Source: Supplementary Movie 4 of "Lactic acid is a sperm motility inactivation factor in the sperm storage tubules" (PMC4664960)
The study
Female birds keep sperm in small tubules of the oviduct. The authors ask what controls sperm motility there, and test lactic acid and pH on ejaculated quail sperm and on the flagellar motor machinery.

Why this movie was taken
It is the pH 7.4 condition of an axoneme sliding assay; a companion movie uses pH 5.4. Ejaculated sperm had their plasma membrane removed with Triton X-100, were placed in a chamber slide, digested with trypsin (10 µg/ml, 2 min), washed with assay buffer and then perfused with buffer containing 1 mM ATP. Single-panel dark-field microscopy, no fluorescent marker: bright means light-scattering material, including the thread-like axonemes. The printed clock runs from about 8.6 to 31.7 s. The moment of ATP arrival relative to the clock is not stated. No scale bar is given.

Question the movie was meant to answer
What, if anything, happens to the shape and integrity of the trypsin-treated axonemes at this pH when ATP is supplied?

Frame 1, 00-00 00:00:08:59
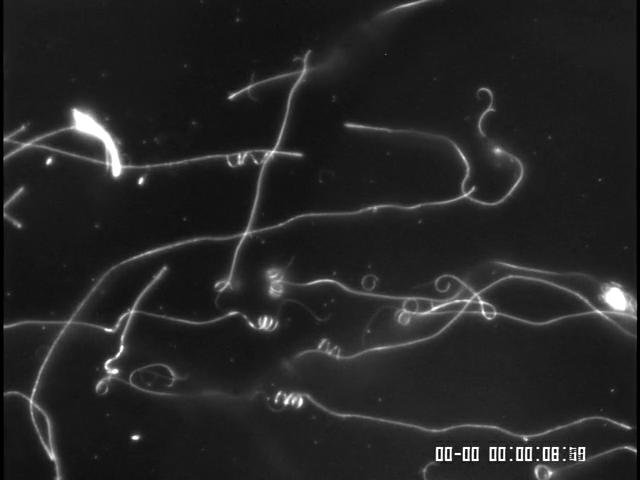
Each thread is the stripped motor core of a quail sperm tail: an axoneme, typically nine doublet microtubules around a central pair. Dynein arms on each doublet hydrolyse ATP and walk along the neighbouring doublet. In an intact tail, nexin links, radial spokes and basal anchoring resist that sliding and convert it into bending waves. Here Triton has removed the membrane, so the perfused buffer sets the pH and ATP directly, and trypsin should have cut many of the elastic links while leaving dynein able to work. If dynein is active at pH 7.4, ATP should therefore make doublets telescope out or peel apart instead of beating.

Most axonemes are still long, continuous, gently curved threads, so they have not disintegrated wholesale. Several, however, carry tight helical coils or loops at an end or along the shaft, and some fainter, finer strands curl beside them. These strands are probably doublets or small bundles that have already separated, since freed doublets coil in other species' axonemes. Whether ATP-driven sliding has already begun is unclear: ATP arrival is not marked, and trypsin or handling could also have frayed the tails. One frame cannot show motion, so these coils are the baseline against which new extrusion must be judged.

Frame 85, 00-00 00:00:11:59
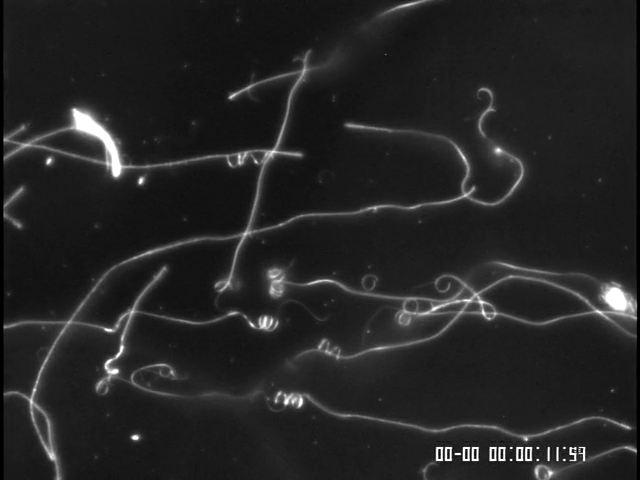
Nearly all the axonemes hold their shape over these three seconds: shafts keep their length and curvature, the helical coils keep their turns, and no new doublet bundle emerges from a shaft. In other species' sperm models, active dynein drives doublets along each other at roughly 0.4-6 µm/s (bull) to tens of µm/s (sea urchin with protease) (PMC4749303), so ongoing sliding should have been visible. Either ATP has not yet reached these axonemes, or they had already slid as far as they could, or something holds the doublets: surviving links, adhesion to the glass or inactive dynein.

One fine, loosely held strand does rearrange. Its nearly closed oval loop keeps its shape until about 10.0 s, then opens by about 10.7 s, and its end becomes a hook with a tight little curl. The freed strand probably relaxed toward its own intrinsic curvature, or was nudged by flow or thermal motion. Residual dynein pulling is possible, but the strand shows no clear lengthening along a partner, the signature of sliding, and part of it also shifts focus.

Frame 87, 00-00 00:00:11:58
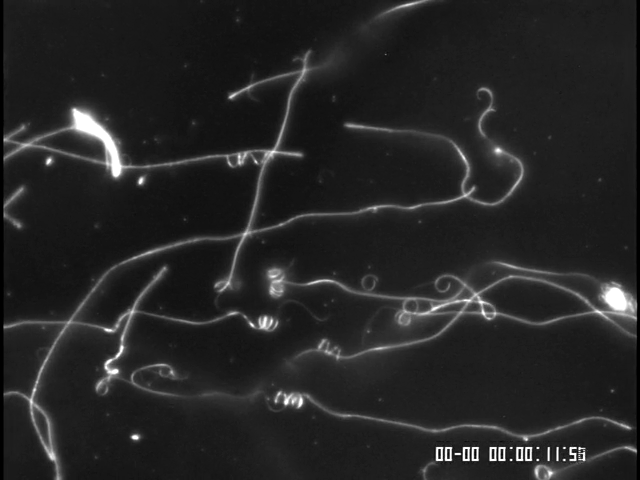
The axonemes do not visibly change: shafts, helical coils and the fine freed strands, including the one that had just relaxed into a hook, all keep their shape and position. No doublet bundle emerges or lengthens along a partner. The printed clock barely moves between these frames, and its last digit is blurred, so this stillness adds almost nothing to the case for or against dynein activity. Even micrometre-per-second sliding could go unnoticed over so short a time.

Absent ATP, incomplete trypsin digestion, adhesion to the glass, inactive dynein and sliding that was already finished all remain possible. Telling these apart needs a longer stretch in which a shaft either thins and extrudes doublets or stays intact.

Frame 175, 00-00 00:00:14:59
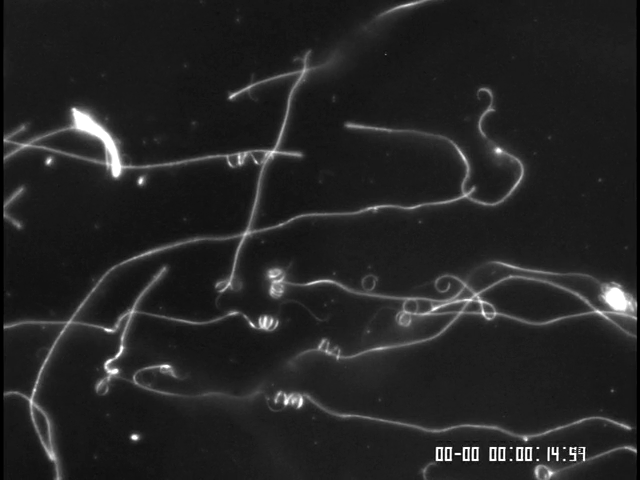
The axonemes stay mechanically quiet for another three seconds: the shafts neither shorten, thin nor extrude a bundle, and the helical coils gain or lose no visible turns. This interval is informative, unlike the last. Quail sperm tails are very long, probably around 200 µm, so if these threads are near full length, sliding at several micrometres per second should have shown. Active doublet sliding is therefore not under way in these axonemes, though this cannot separate absent ATP, inactive dynein, remaining links or adhesion from sliding that was already finished.

Only the loose, hooked strand still shifts. Its bend sways slightly and the round curl near its tip gradually comes to look flatter and more compact. The strand's base stays put and no length feeds out, which suits a thin, flexible doublet bundle moved by thermal motion or weak flow, and partly turning out of focus, better than dynein pulling.

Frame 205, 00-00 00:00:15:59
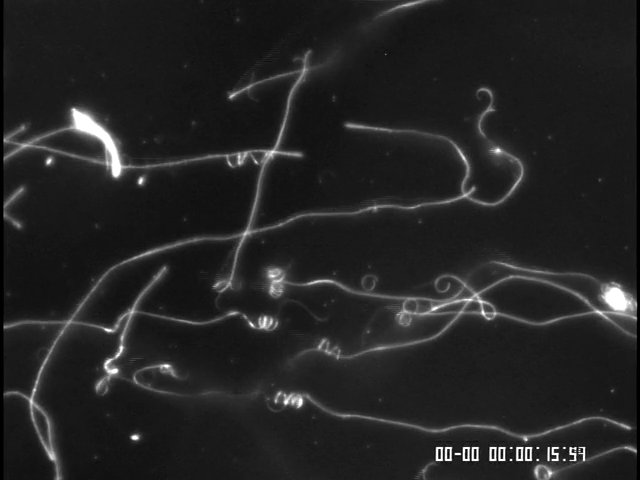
The axonemes remain mechanically quiet for almost all of this second: shafts keep their length and curvature, helical coils keep their turns, and even the loose hooked strand barely shifts. No doublet bundle emerges, so nothing yet shows dynein driving the doublets apart.

Only at the very end does something differ. Faint comb-edged ghosts appear beside several separate axonemes, including a thin oblique trace leaving the fixed tip of the uppermost axoneme, while the main shafts stay in place. Interlaced or blended video can mix in a slightly later image, so these ghosts may record the first instant of rapid movement, or merely a recording or compression fault. If they are movement, their near-simultaneous appearance across unconnected axonemes would suit a shared trigger, probably perfusion flow, perhaps carrying ATP. Flow would push axonemes bodily; dynein-driven sliding would thin shafts and extrude doublets. Neither is established here, so the next frames must decide.

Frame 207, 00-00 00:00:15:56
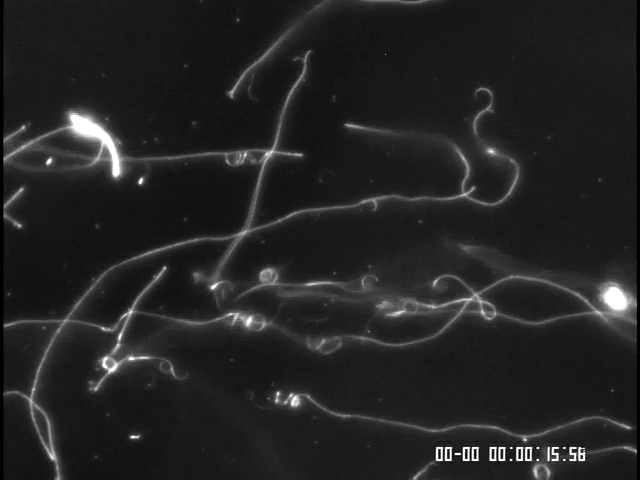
Fluid flow is probably now sweeping the chamber, most likely the perfusion meant to bring ATP, and it drags every loosely held part of the axonemes at once. Within about 0.07 s (the clock's last digits are unreliable here), the free ends, several coils and the lower part of the steep shaft shift in broadly the same direction, away from the bright clump. The raised stretch of the uppermost axoneme swings sharply about its fixed tip, a strand beside the sperm head swings out into an arch, and the loose hooked strand folds into a new path. The sperm head and the lowest axoneme's shaft, presumably stuck to the glass, do not move, and the long curved shaft shifts only slightly.

Shared direction across unconnected axonemes favours drag over dynein, whose sliding should follow each axoneme's own axis. Some helices open or show as rings, but stretching or tilting could explain this; no shaft clearly thins or extrudes doublets, although blur hides some. The faint traces I left undecided were real movement: the swung axoneme now lies where its trace ran. Whether ATP has arrived remains unknown, so this is the moment after which sliding should be sought.

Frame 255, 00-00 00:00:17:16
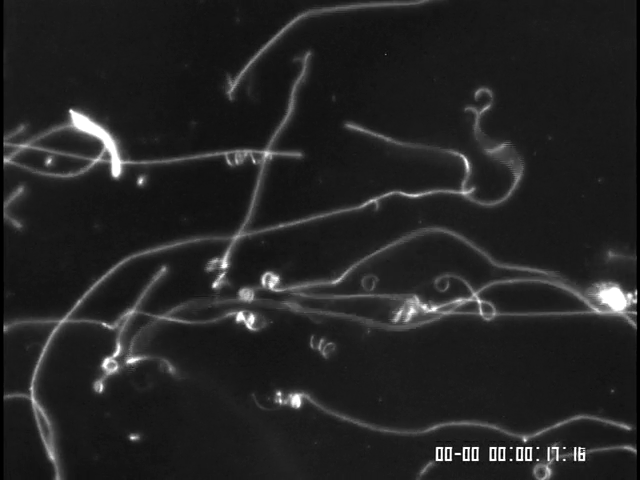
The loosely held axonemes move in two bursts with near-stillness between them, so they are still being rearranged, and doublet extrusion is not yet established. At about 16.0 s, one long shaft shifts sideways off a helical coil, which stays behind. That coil is therefore probably a separate doublet bundle stuck to the glass, or tied to the shaft only by something too fine to see. Its neighbours hardly move, which suits a shaft losing its grip on the glass better than uniform flow, though local dynein force is possible.

Focus softens from about 16.7 s, which hides fine strands. From about 17.0 s a second burst follows: the strand arched beside the sperm head changes its curve, the arched axoneme leading to the bright clump bows outward, the serpentine axoneme smears sideways, and the uppermost axoneme's tip begins to fray. Coils crowd at the steep shaft's lower end. These differing motions weaken my single-direction drag explanation. The crowded coils could be doublets newly freed by dynein, or existing coils displaced or brought into focus; no shaft clearly thins.

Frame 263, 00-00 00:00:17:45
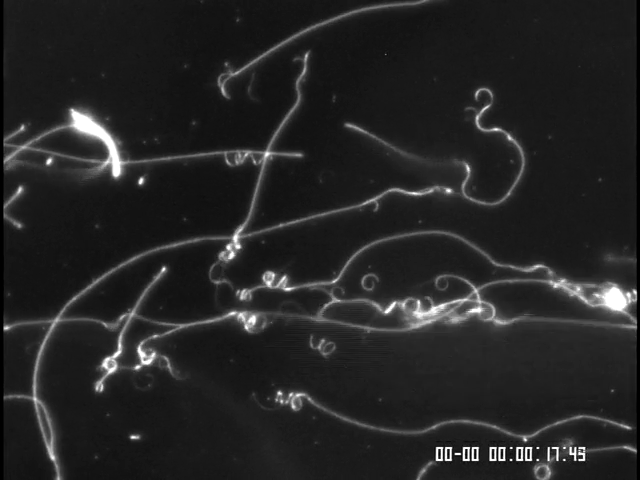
Dynein is now probably driving the doublets apart, so several axonemes are coming undone in about a third of a second. On the steep shaft, the coils crowded at the lower end advance up the shaft to where it crosses its neighbour, leaving fine loops behind. Beside the bright clump, twisted strands spread outward along a previously smooth shaft, while the central coil mass unravels into wavy, curled bundles. The long axoneme ending beside the short one's knot winds its end into a bright coil, and the uppermost axoneme's end frays into curls. Late in the interval, the long curved shaft's tip pulls back from the serpentine axoneme, ending in a bright knot.

These changes follow each axoneme's own axis and run in different directions, while neighbouring helices stay still. That favours sliding over the perfusion drag I first proposed, and makes newly freed doublets the better reading of the crowded coils. Flow may still have delivered the ATP. Individual doublets are not resolved, so recoil of already loosened strands could contribute.

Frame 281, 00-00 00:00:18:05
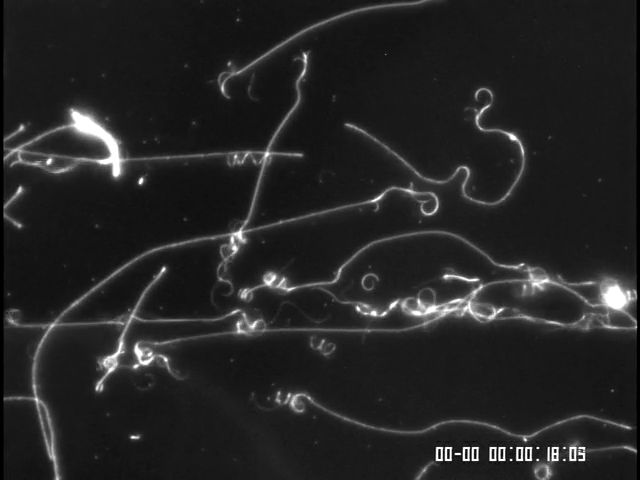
Dynein-driven disassembly probably continues through this 0.6 s: parts of axonemes separate, and the freed bundles curl up. On the shaft running from the central coils to the bright clump, tight waves appear early, then stretch out toward the clump to leave finer, partly separate strands. The twisted strands on the neighbouring shaft gather into a compact coil, leaving a cleaner, thinner length beside it, the best sign so far of shaft thinning. The long curved shaft's tip rolls steadily into a ring, so the bright knot noted earlier was probably the start of this curl, seen nearly end-on.

Lower down, two filaments lying together snap apart into nearly parallel lines. They are probably the lower horizontal axoneme and the long axoneme whose end had just coiled, since these crossed as separate threads moments earlier; contact between neighbours has been released, rather than one axoneme split. At about 17.8-17.9 s, the arch beside the sperm head collapses into wavy strands.

Several shafts stay intact, so uniform flow fits poorly. Curling itself needs no motor, because freed doublets can recoil elastically; sliding would be the step that frees them.

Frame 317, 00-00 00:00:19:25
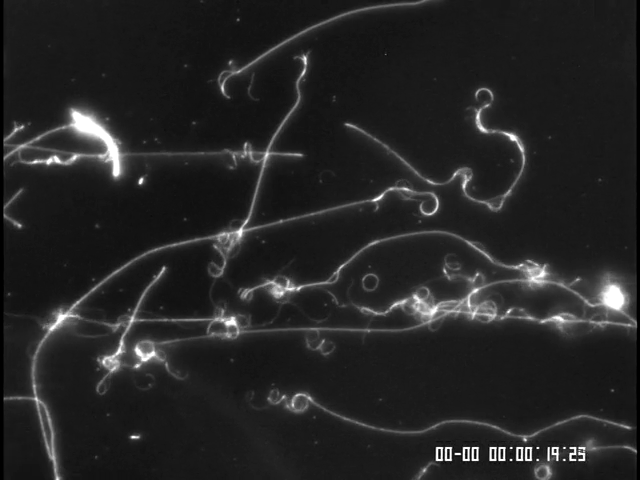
Dynein-driven sliding probably continues, now most clearly on the lower horizontal axoneme. Within 0.15 s a ring springs up where it crosses the long curved shaft, while a separate coil at its outer end travels inward along the axoneme and joins that ring by about 18.6 s. The merged loops form a tight tangle at the crossing, and the stretch beyond fades to faint strands. This is stronger evidence of thinning than the earlier coil, because length is lost from one place as coils gather in another. The segment on the other side loses its bend and pulls straight by about 0.6 s, as if under tension, while its end coil opens into rings.

Disassembly also reaches quieter axonemes: the serpentine one gradually sheds fine loops at its bends, the short one's lower end curls into a loop, and the regular helix where the upper horizontal axoneme meets the steep shaft becomes irregular. Bending strain may help doublets escape at bends. Hazy bands, probably carried by fluid above the glass, cross the upper field at 18.2-18.6 s without shifting the shafts, so drag is a poor explanation. The uppermost and long curved shafts remain largely continuous, perhaps because their links survived trypsin.

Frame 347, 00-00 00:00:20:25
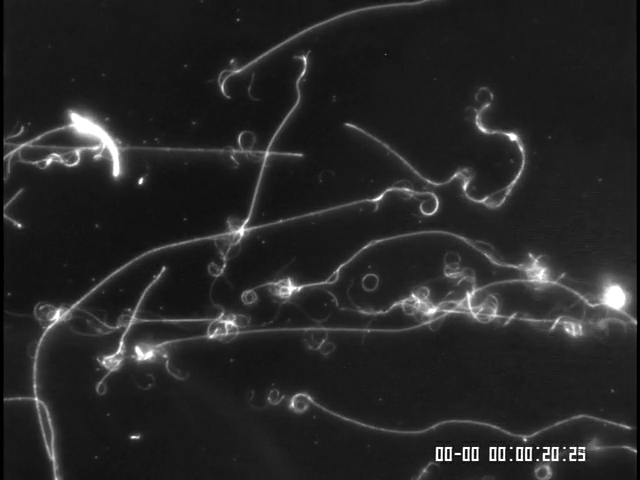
Disassembly continues, but the mode is shifting: at the sites that came apart first, freed bundles now mainly uncoil, while new splitting appears elsewhere. At the lower horizontal axoneme's crossing with the long curved shaft, the tight tangle springs open into rings within about 0.3 s and then barely changes, while the straightened segment stays taut. Fast release followed by a hold suits elastic recoil of doublets that dynein had already pushed out.

The helix on the upper horizontal axoneme, quiet during the first burst, gradually loses its regular turns and opens into one large loop. Its shaft does not visibly shorten, so this too could be passive relaxation.

Near the sperm head, the tight zigzag on the lower strand opens into wider loops around a bright node, with finer strands showing between them. Continuing sliding could feed length into these loops, but uncoiling would look the same. The arch's end and the serpentine axoneme's lower bend also separate into finer strands, where shear between doublets remains the likelier driver. Other long shafts still hold together, so disassembly remains uneven.

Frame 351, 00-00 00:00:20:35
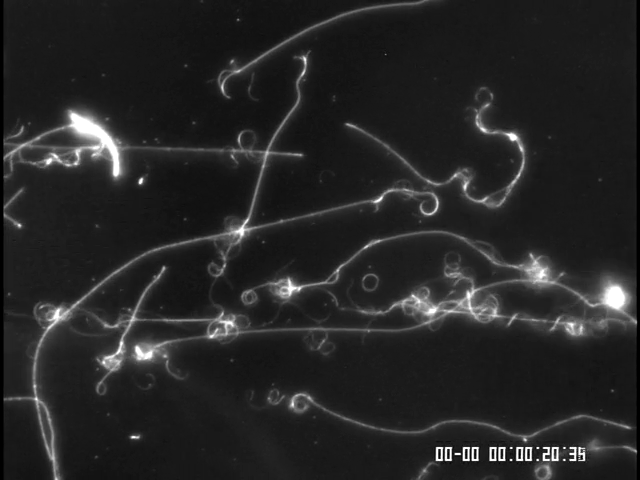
The axonemes are in a near-pause: over this 0.1 s no new doublet bundle clearly leaves a shaft, and the tangles, rings and long curved shafts hold their shapes. The straightened segment of the lower horizontal axoneme also stays taut between its two tangles, so whatever tension or adhesion straightened it has not let go. A broad haze meanwhile sweeps across the field from the bright clump past the sperm-head side. It is probably out-of-focus material carried by fluid above the glass, yet even the free ring does not follow it, which argues against drag as the cause of the disassembly.

The one likely change is near the sperm head, where a small loop on the lower strand starts to close onto its bright node and the wide loop beside it sharpens. That could be local pulling or loose doublets settling; the shift is too small to assign to dynein.

The pause does not show that dynein has stopped, since sliding at several micrometres per second would move a doublet by less than a micrometre in this time. It does show that no fast release is under way, which fits disassembly proceeding in separate episodes, probably as individual links fail.

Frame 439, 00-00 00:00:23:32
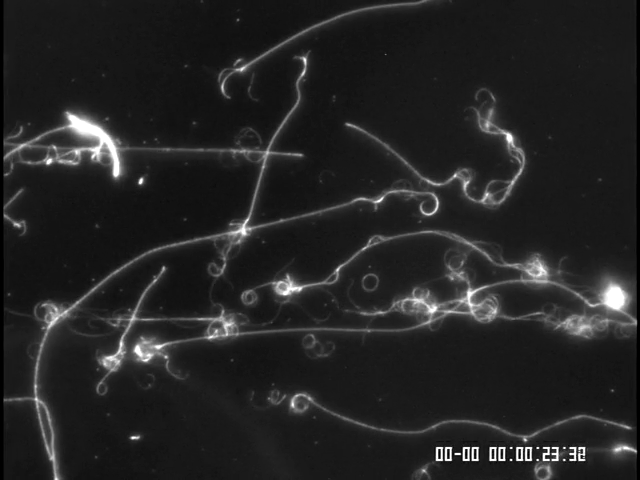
Disassembly resumes and now splits axonemes along their lengths, probably as dynein shears the remaining trypsin-weakened links. The serpentine axoneme begins to separate within half a second, and by about one second its upper limb is a loose braid of fine strands. Its bright node stays a junction, perhaps where links survive. Buckling of sliding doublets could open these gaps, although bending strain may help.

Near the sperm head, the looped lower strand draws nearly straight beside its bright node by about 20.8 s, as if length were taken up or tension restored, and later loosens into curls. The fray beneath the head also curls. On the lower horizontal axoneme a faint strand bows away from the taut segment, which itself stays straight. The upper one's large loop divides into several loops, and a small side loop opens on the arched axoneme's shoulder nearest the central coils. Late on, the long curved shaft buckles just behind its curled tip.

The detached ring and several long shafts barely change, arguing against general flow. Focus softens midway, but the separated strands remain when it recovers.

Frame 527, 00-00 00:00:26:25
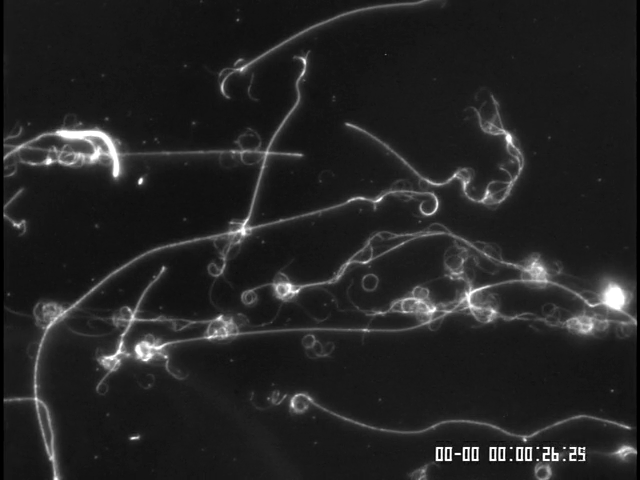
Dynein-driven shear probably continues, and it now splits the long arched axoneme leading to the bright clump. At about 24.3 s it carries only small side loops along one main shaft, but between about 24.5 and 24.8 s it parts into a straighter strand and a bulging, looping one, and they stay apart. Both still run between the same nodes, so their unequal lengths suggest that one doublet group slid and buckled against another, although release of stored bending could contribute.

On the lower horizontal axoneme, loops gather where it meets the short axoneme by 24.3 s. The stretch between there and the next tangle stays taut until about 25.3 s, then goes slack and zigzags within half a second, so a tension-bearing link or glass contact has probably failed.

The thick, curved sperm head, meanwhile, bends over gradually, fastest after 25.3 s, as loops beside it round up. Its blurred free end also sharpens, so part of this is probably a raised end tilting down into focus. Attached bundles are perhaps pulling it, since the head has no motor. The uppermost and long curved shafts still hold, so disassembly remains selective.

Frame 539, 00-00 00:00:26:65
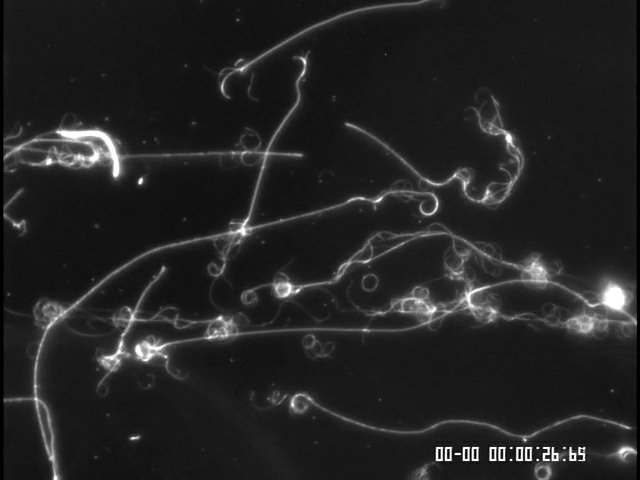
The slackened stretch of the lower horizontal axoneme now splits open, so its loss of tension was followed by separation of the doublet bundles still running together there. Between the short axoneme and the next tangle, a strand bulges away into a loop between about 26.39 and 26.45 s, while its partner keeps close to the original line and the tangles at both ends stay put. The loop then holds its shape.

With its end nodes fixed, the bulging strand must carry excess length, probably fed in by earlier dynein-driven sliding and held under compression until a remaining link or glass contact gave way. The sudden step followed by a hold suits buckling released by such a failure better than steady sliding during these frames, though a brief burst of dynein activity cannot be excluded.

The sperm head's bending has paused, with only slight rearrangement of the bundles beside it. Neighbouring shafts and the split arch barely move, so the release is local rather than flow-driven.

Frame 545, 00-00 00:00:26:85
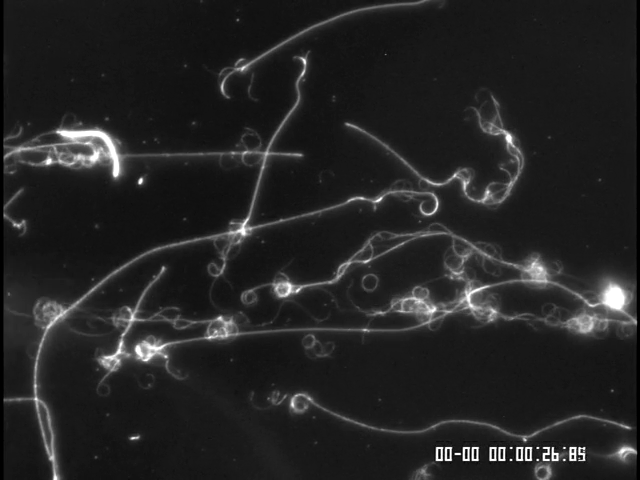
The axonemes are in another pause: over 0.2 s no shaft visibly thins, splits or extrudes a doublet bundle. The newly bulged loop on the lower horizontal axoneme keeps its shape between its two tangles, as expected if the buckled bundle has settled into a relaxed state. The split arch, the serpentine braid and the bundles beside the sperm head also hold. Slow dynein-driven sliding could still go unseen over so short a time, so this shows only that no abrupt release is occurring.

A faint, diffuse haze meanwhile crosses the field from the bright clump toward the long curved shaft. It is probably out-of-focus material carried by fluid above the glass, although an illumination artefact is possible. If it is carried material, even the loose loops and the free ring do not follow it, so flow at that height is not enough to rearrange them. That modestly supports internal forces over drag for the recent splitting, though flow near the glass is normally slower.

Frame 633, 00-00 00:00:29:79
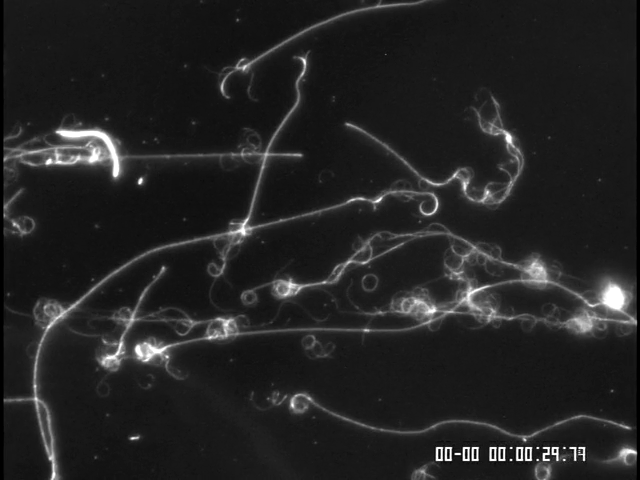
Disassembly resumes after the pause, and freed bundles sort into taut strands and slack loops, probably because remaining dynein activity still shifts length between neighbouring doublets. On the lower horizontal axoneme, the bulged loop folds toward the inner tangle by about 27.8 s while its wavy partner pulls straight by 28.3 s, so the loop had not settled into a relaxed state as I suggested. Strands near the central coils also straighten, with small loops gathered alongside. Pairing tension with slack suits sliding between bundles, although recoil after a link fails could do the same.

Beside the sperm head, curls draw out into nearly parallel strands while the head stays still, so its earlier bending has ended. The short axoneme frays just above its lower knot, mostly after 28.3 s. The nearby short fragment's kinked end opens into a ring by then, probably by passive curling.

The uppermost and long curved shafts remain continuous even now, so disassembly at this pH is extensive but incomplete, perhaps reflecting uneven trypsin digestion.

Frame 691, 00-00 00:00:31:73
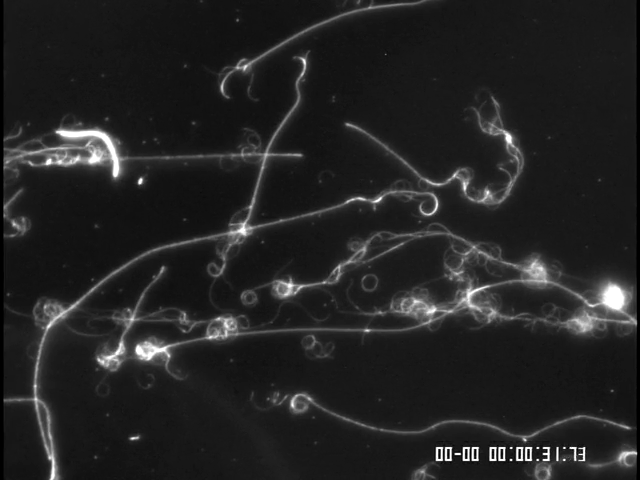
Disassembly has slowed but not stopped: short stretches still give way while most freed bundles rest. On the lower horizontal axoneme, the slack loop beside the inner tangle holds until about 30.7 s, then collapses into a compact twisted coil by 31.1 s and stays there. Its neighbouring strand barely moves, so stored twist or curvature probably relaxed as a link or glass contact failed, though a brief dynein pull could have started it.

The short axoneme's lower end keeps loosening, its knot opening into wider loops mainly before 31.1 s. At the very end, a fine loop bows out from the steep shaft just above its crossing with the long curved shaft, suggesting that a doublet bundle is newly escaping there.

The uppermost and long curved shafts remain continuous at the clip's close. At pH 7.4, then, many axonemes lost their integrity in a way best explained by dynein-driven sliding plus elastic curling, but unmarked ATP arrival and unresolved doublets keep that an inference.

